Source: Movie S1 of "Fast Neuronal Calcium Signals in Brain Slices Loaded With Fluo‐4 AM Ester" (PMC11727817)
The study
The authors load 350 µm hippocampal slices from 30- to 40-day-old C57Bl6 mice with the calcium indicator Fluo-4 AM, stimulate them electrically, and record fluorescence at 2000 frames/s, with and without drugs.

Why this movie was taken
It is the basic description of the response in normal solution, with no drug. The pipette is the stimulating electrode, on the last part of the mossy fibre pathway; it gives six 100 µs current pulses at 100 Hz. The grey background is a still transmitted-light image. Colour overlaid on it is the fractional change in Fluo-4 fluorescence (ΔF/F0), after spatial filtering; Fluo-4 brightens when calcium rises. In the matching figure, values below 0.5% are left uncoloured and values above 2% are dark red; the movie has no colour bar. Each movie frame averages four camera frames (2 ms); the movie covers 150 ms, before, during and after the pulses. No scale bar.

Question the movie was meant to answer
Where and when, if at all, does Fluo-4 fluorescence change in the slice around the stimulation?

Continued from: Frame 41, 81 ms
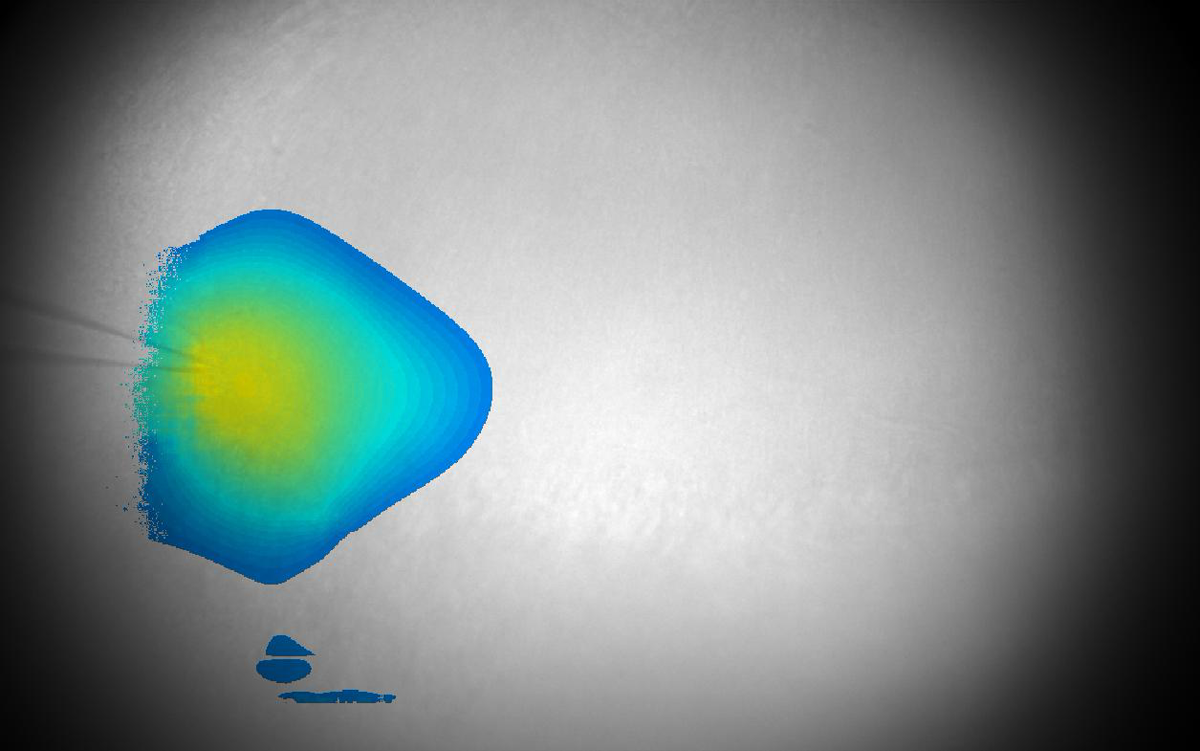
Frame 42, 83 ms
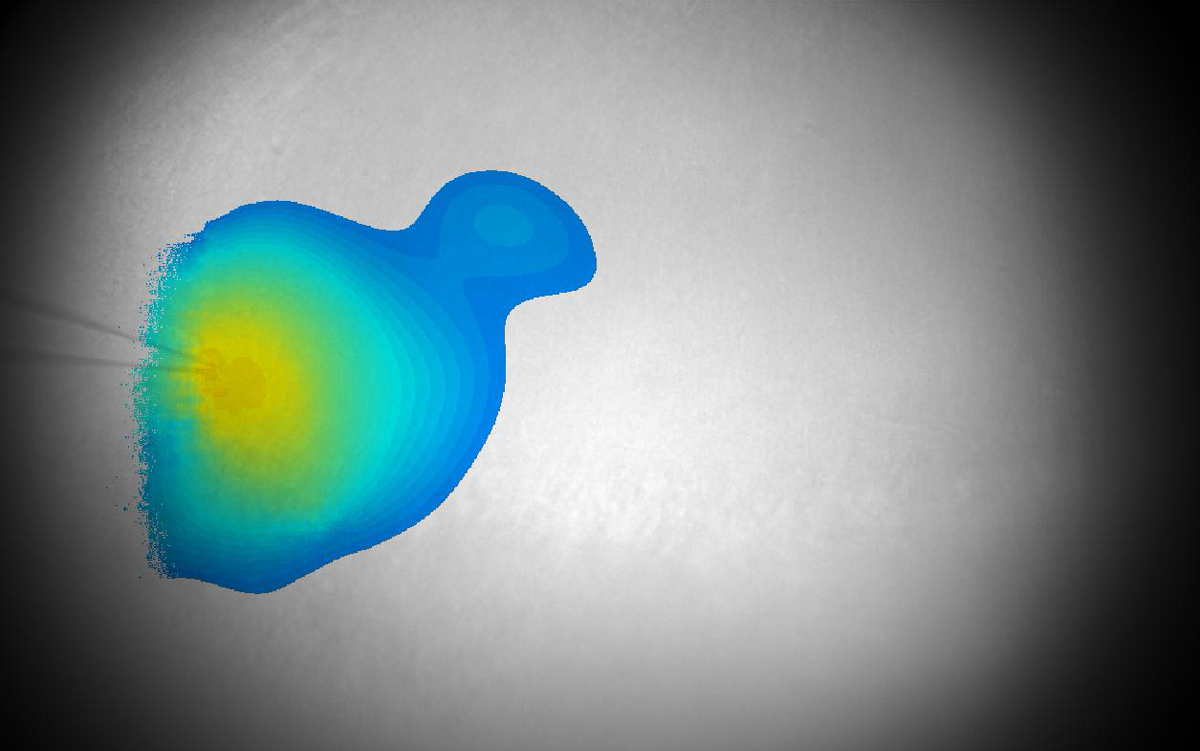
The tissue at the electrode is still taking on calcium: Fluo-4 fluorescence beside the tip rises a little above its 81 ms level, to about 1.2%, continuing the same step, as at 73 ms. If the first pulse came near 31 ms, as the companion movie suggests, the sixth has now been delivered and clearance should soon take over.

A side lobe now joins the main response ahead of the tip and to one side, with its own weak peak near 0.6%. It covers almost all of the area that crossed threshold at 71 ms. Repeated return to one place, after no such patch at rest, favours a small real calcium rise. Direct excitation simply fading with distance wouldn't give a second peak, whereas axons with dense boutons there, or cells driven through facilitated synapses, could. Filtering could create the bridge to the main response.

The main response is rounder, and its moderate signal now reaches about as far on the flanks as ahead, so the forward bias I noted at 81 ms looks weak.

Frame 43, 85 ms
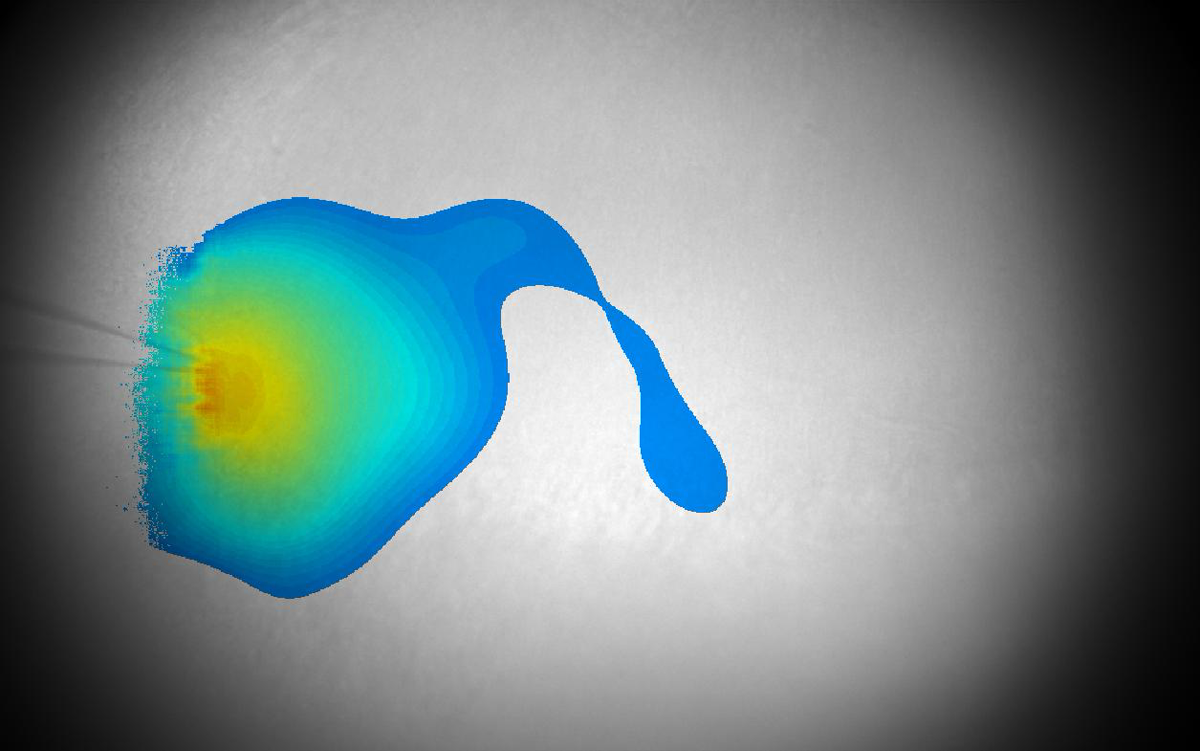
Calcium near the electrode is at its peak about 4 ms after the 81 ms step and has probably levelled off, as it did at 75 ms. Fluo-4 fluorescence edges higher right at the tip, reaching about 1.3–1.4% there, but the strongly responding area around it doesn't grow. That small gain follows the pipette's shadowed edge, where dim baseline light makes ΔF/F0 less reliable. No further pulse is expected if six began near 31 ms.

The side lobe persists for a second successive frame in the place where patches appeared at 71 and 75 ms, so real calcium entry there is more plausible still. Its separate peak has flattened into a ridge joined to the main response, however, which weakens the case for a distinct focus of firing; active axons or dendrites could also give a ridge.

A thin tail now runs from the lobe toward the grainier, probable cell-body band. Spikes could cover such a path quickly, perhaps recruiting cells there, but signal this near threshold, in one frame, could be noise linked by filtering.

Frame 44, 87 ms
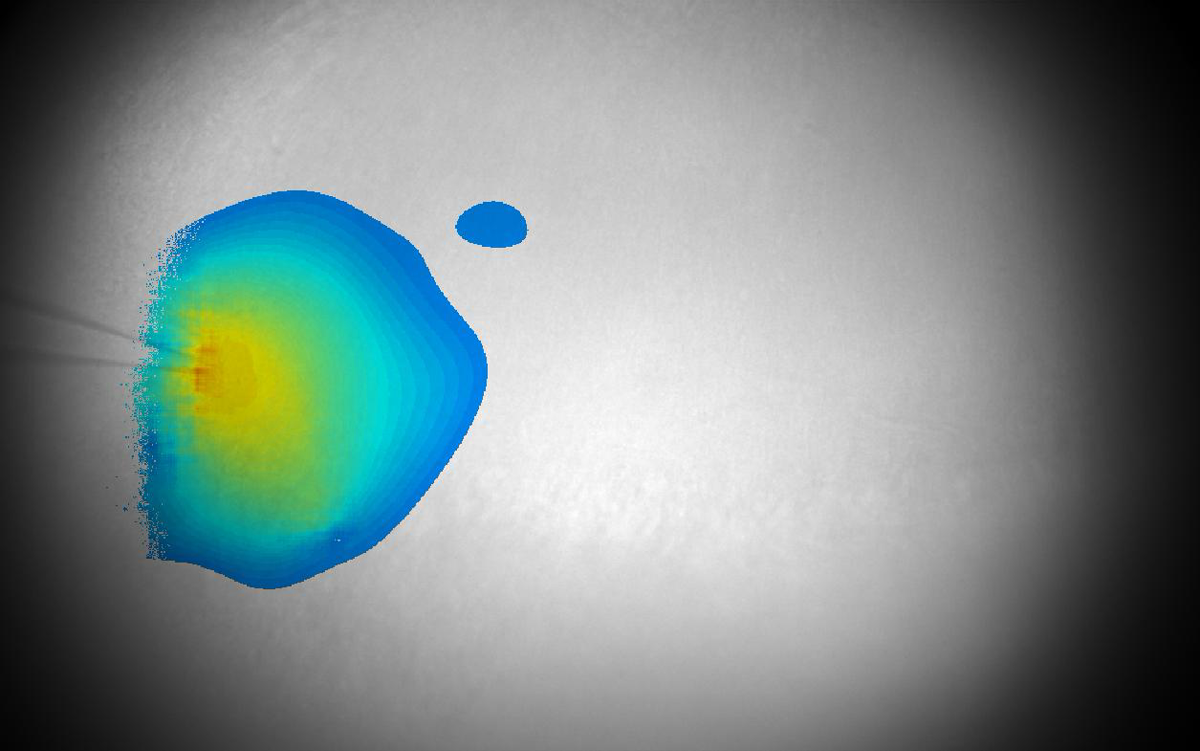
Calcium beside the electrode holds its plateau, as expected after the last pulse and before clearance shows: Fluo-4 fluorescence near the tip stays at roughly its 85 ms level, and any loss is too slow to show over 2 ms.

The thin tail toward the probable cell-body band is gone after one frame, so it gives no good evidence of recruitment there. The side lobe has shrunk to a small, barely suprathreshold patch, cut off from the main response but close to where the lobe peaked. Three successive frames in about the same place, after two earlier appearances, make a small calcium rise there fairly likely, in axons, boutons or dendrites. Its rapid fading is still too fast for clearance alone, so noise must decide when it shows.

Stronger signal now extends along the opposite flank of the main response. Delayed synaptic calcium entry could do this, but the sharp edge where it ends looks more like a processing effect than a cellular boundary.

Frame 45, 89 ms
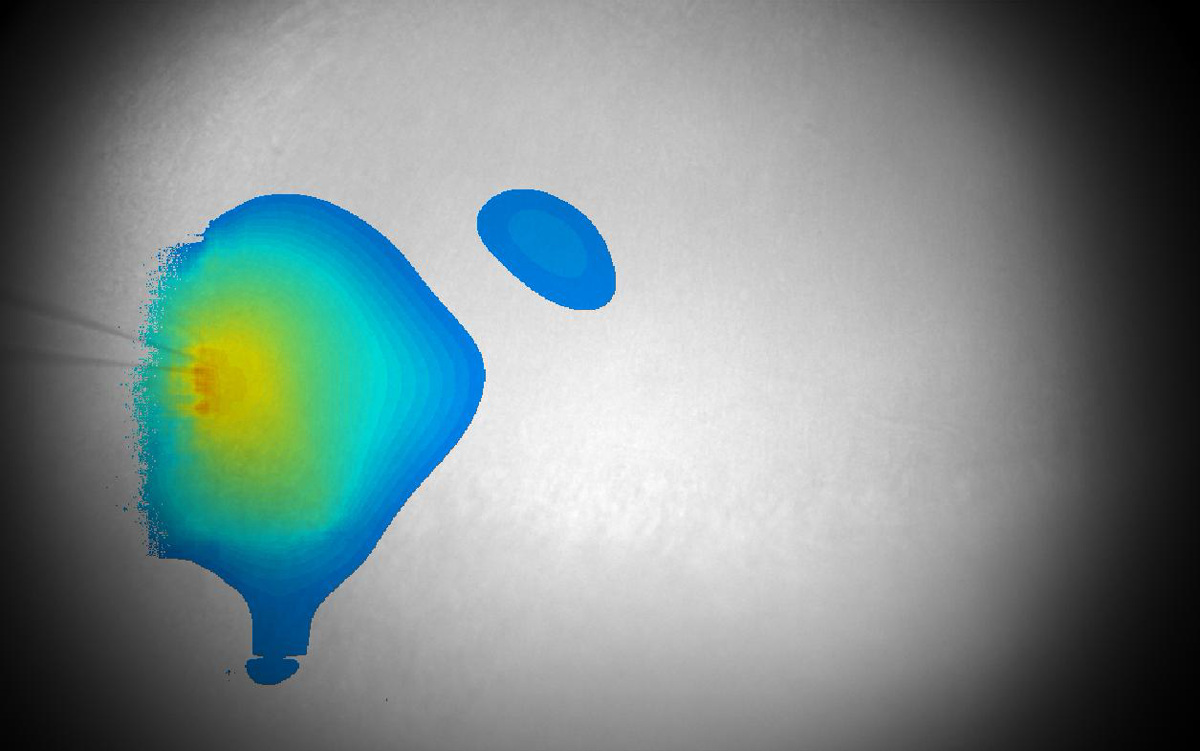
The tissue around the electrode still holds most of its calcium: Fluo-4 fluorescence beside the tip has slipped only from about 1.23% at 85 ms to 1.17%, and the forward lobe keeps the same reach. Clearance could be starting, but the change is near the flicker. The stronger signal I noted along one flank at 87 ms has partly receded, too quickly to need delayed synaptic entry as an explanation.

The separate site ahead and to one side has grown, and its centre now rises just above the lowest displayed level. With signal near here in four successive frames, and at 71 and 75 ms, a small real calcium rise is the better reading. Cells firing late through facilitated synapses could produce it, as could boutons or dendrites sitting just around threshold. The patch's centre has shifted farther from the electrode, so noise is probably still shaping it.

A squared-off tail on the opposite flank runs to the spot seen at 75 and 81 ms. It lies in dim tissue, and its straight edges suggest processing and not a fibre tract, though weak signal may underlie it.

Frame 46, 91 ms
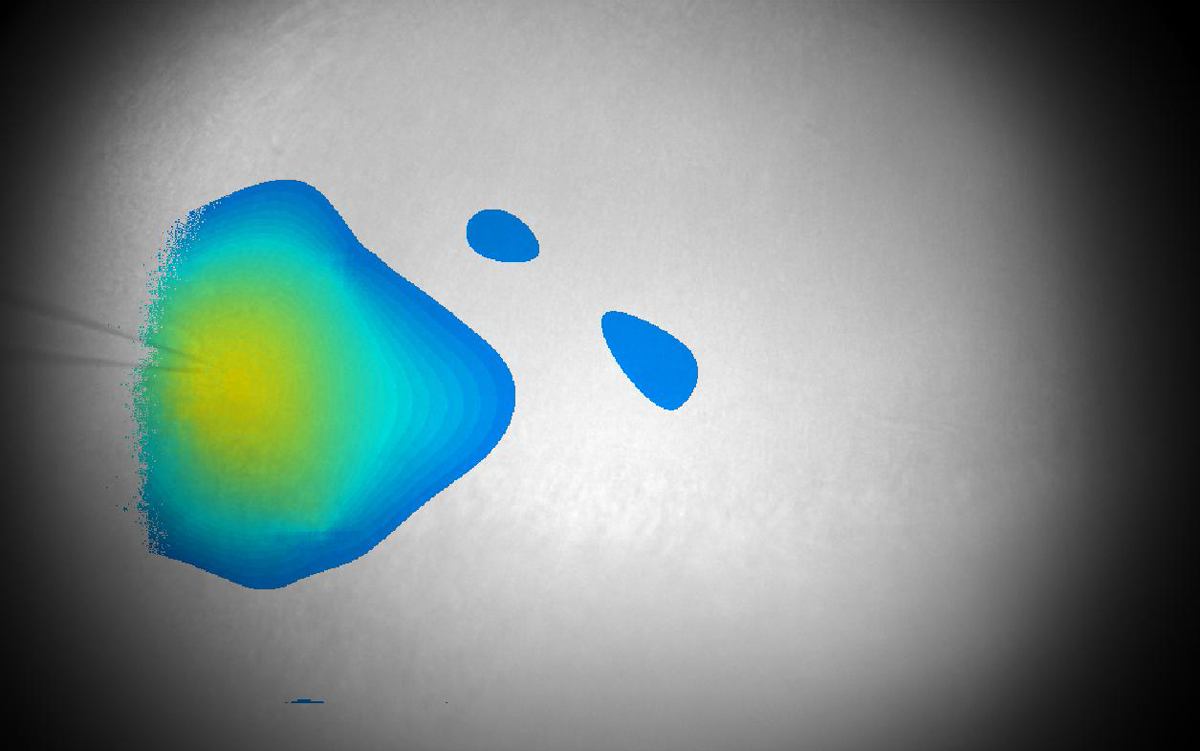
The tissue at the electrode takes no new calcium step at 91 ms, which fits a train of six pulses that began near 31 ms and ended with the 81 ms step. Fluo-4 fluorescence right at the tip falls slightly, but the highest values lost lay along the pipette's shadowed edge, where ΔF/F0 is unreliable; just ahead of the tip it holds at about 1.2%. Buffers and pumps are probably working against calcium with no new entry to oppose them.

The forward lobe reaches farther, and its moderate signal advances a little too. Late synaptic firing could begin this way, but similar extensions have reversed within a frame or two.

The outlying signal has broken into two weak patches. One is back near the site's position at 83–87 ms, so the outward shift at 89 ms was probably noise and the site looks stable. The other, farther ahead, partly overlaps where the thin tail ran at 85 ms. Scattered weak calcium entry in axons or dendrites fits this better than a single strong focus of recruited cells.

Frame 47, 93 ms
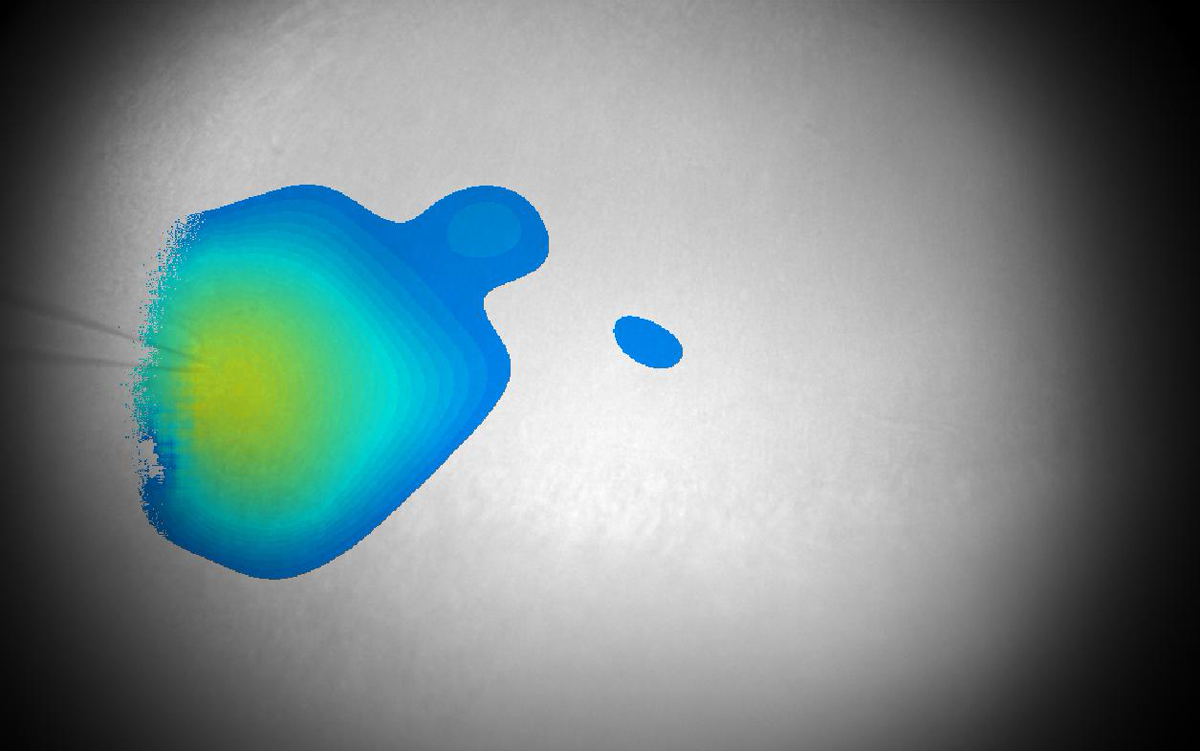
The tissue at the electrode has stopped gaining calcium and has begun to lose it: Fluo-4 fluorescence beside the tip falls from about 1.2% to 1.1%, extending the slip since 85 ms. With no step at 91 or 93 ms, the 81 ms rise was probably the sixth pulse's, the first near 31 ms having been too weak to cross threshold. A late pulse that added little calcium, because fewer axons fired or their channels inactivated, isn't excluded. Buffers and pumps are probably beginning to win, though each single change is close to the flicker.

The side lobe rejoins the main response and regains a weak peak at its usual place. Its return while the tip signal falls strengthens the case for a small, real calcium rise there, perhaps in boutons or in dendrites receiving synaptic input. The patch farther ahead shrinks but stays put; two frames don't establish it as a response.

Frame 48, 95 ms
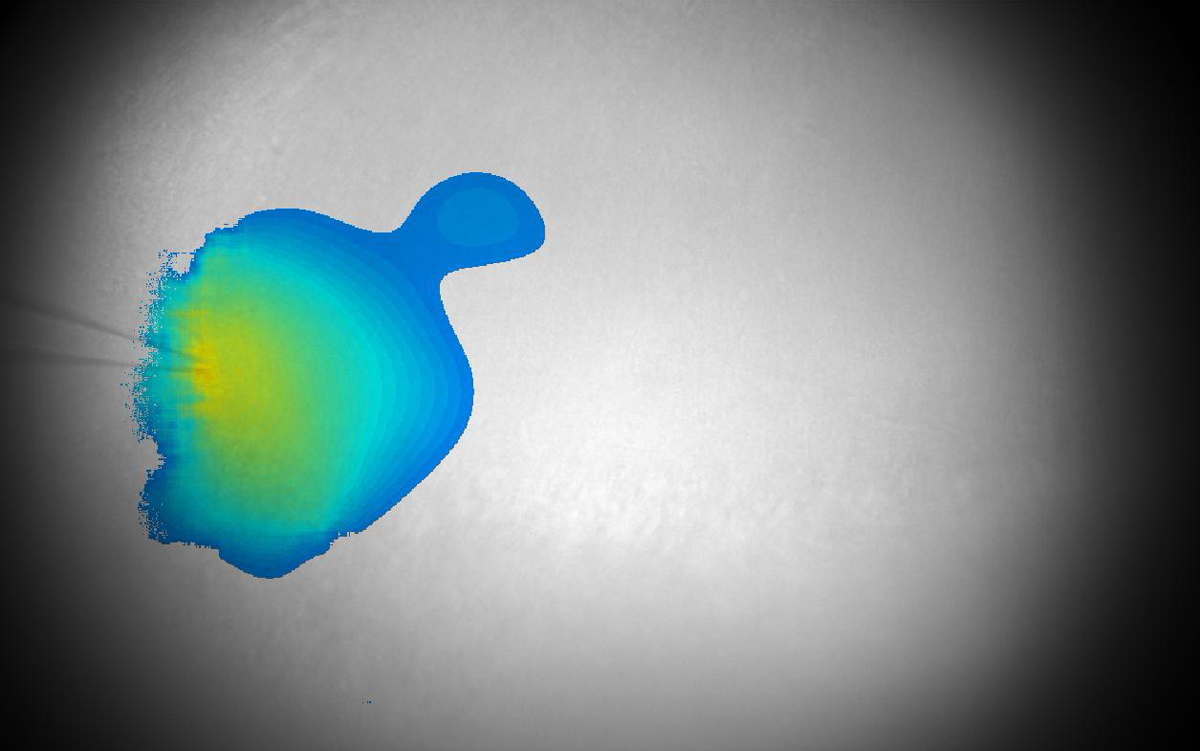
Calcium near the electrode is past its peak, and clearance is beginning to tell. Just ahead of the tip Fluo-4 fluorescence stays at about 1.1%, roughly a tenth below its 85 ms value. It rises a little right at the tip, but that gain hugs the pipette's shadowed edge, where ΔF/F0 is unreliable. Earlier pulse-locked steps raised or widened the response in the tissue ahead, whereas here both the forward lobe and its moderate signal draw back. A late step therefore looks unlikely. Buffers and pumps could produce the retreat, although the edge alone has reversed this much before.

The side lobe keeps its weak peak in nearly the same place as at 93 ms while the forward lobe shrinks. Seven successive frames with signal around this site favour a small, real calcium rise there, in boutons, axons or dendrites, though its narrow bridge to the main response may come from filtering. The patch farther ahead has gone, leaving it unproven. The new straight-edged cut along one flank looks like processing, not a cell-layer boundary.

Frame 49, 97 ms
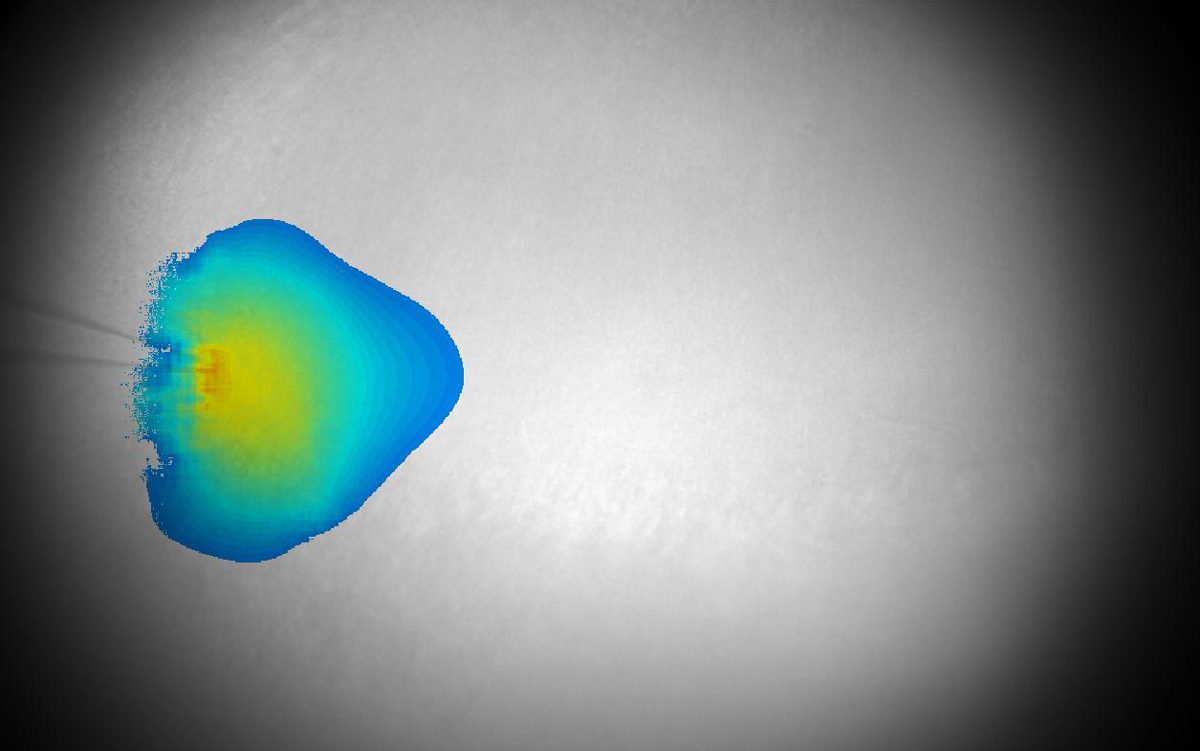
The decline near the electrode is interrupted: Fluo-4 fluorescence just ahead of the tip rises from about 1.1% back to 1.2%, and this time the gain reaches beyond the pipette's shadowed edge, so shadow alone doesn't explain it. A new pulse is a poor explanation, because 16 ms after the 81 ms step doesn't fit a 100 Hz train. Late CA3 firing or continued calcium entry near the tip could contribute, but one small rise is also within the flicker seen so far.

The outer response moves the other way: the forward lobe and its moderate signal draw in, and both flanks weaken. Clearance could pull weakly loaded tissue below threshold first, but it wouldn't raise the centre.

The side lobe disappears within 2 ms. That is too fast for clearance alone, but its peak had stood less than 0.1% above threshold, so a small drop would hide it. Its loss as the flanks weaken fits a weak calcium rise sinking below threshold with the rest of the outer response.

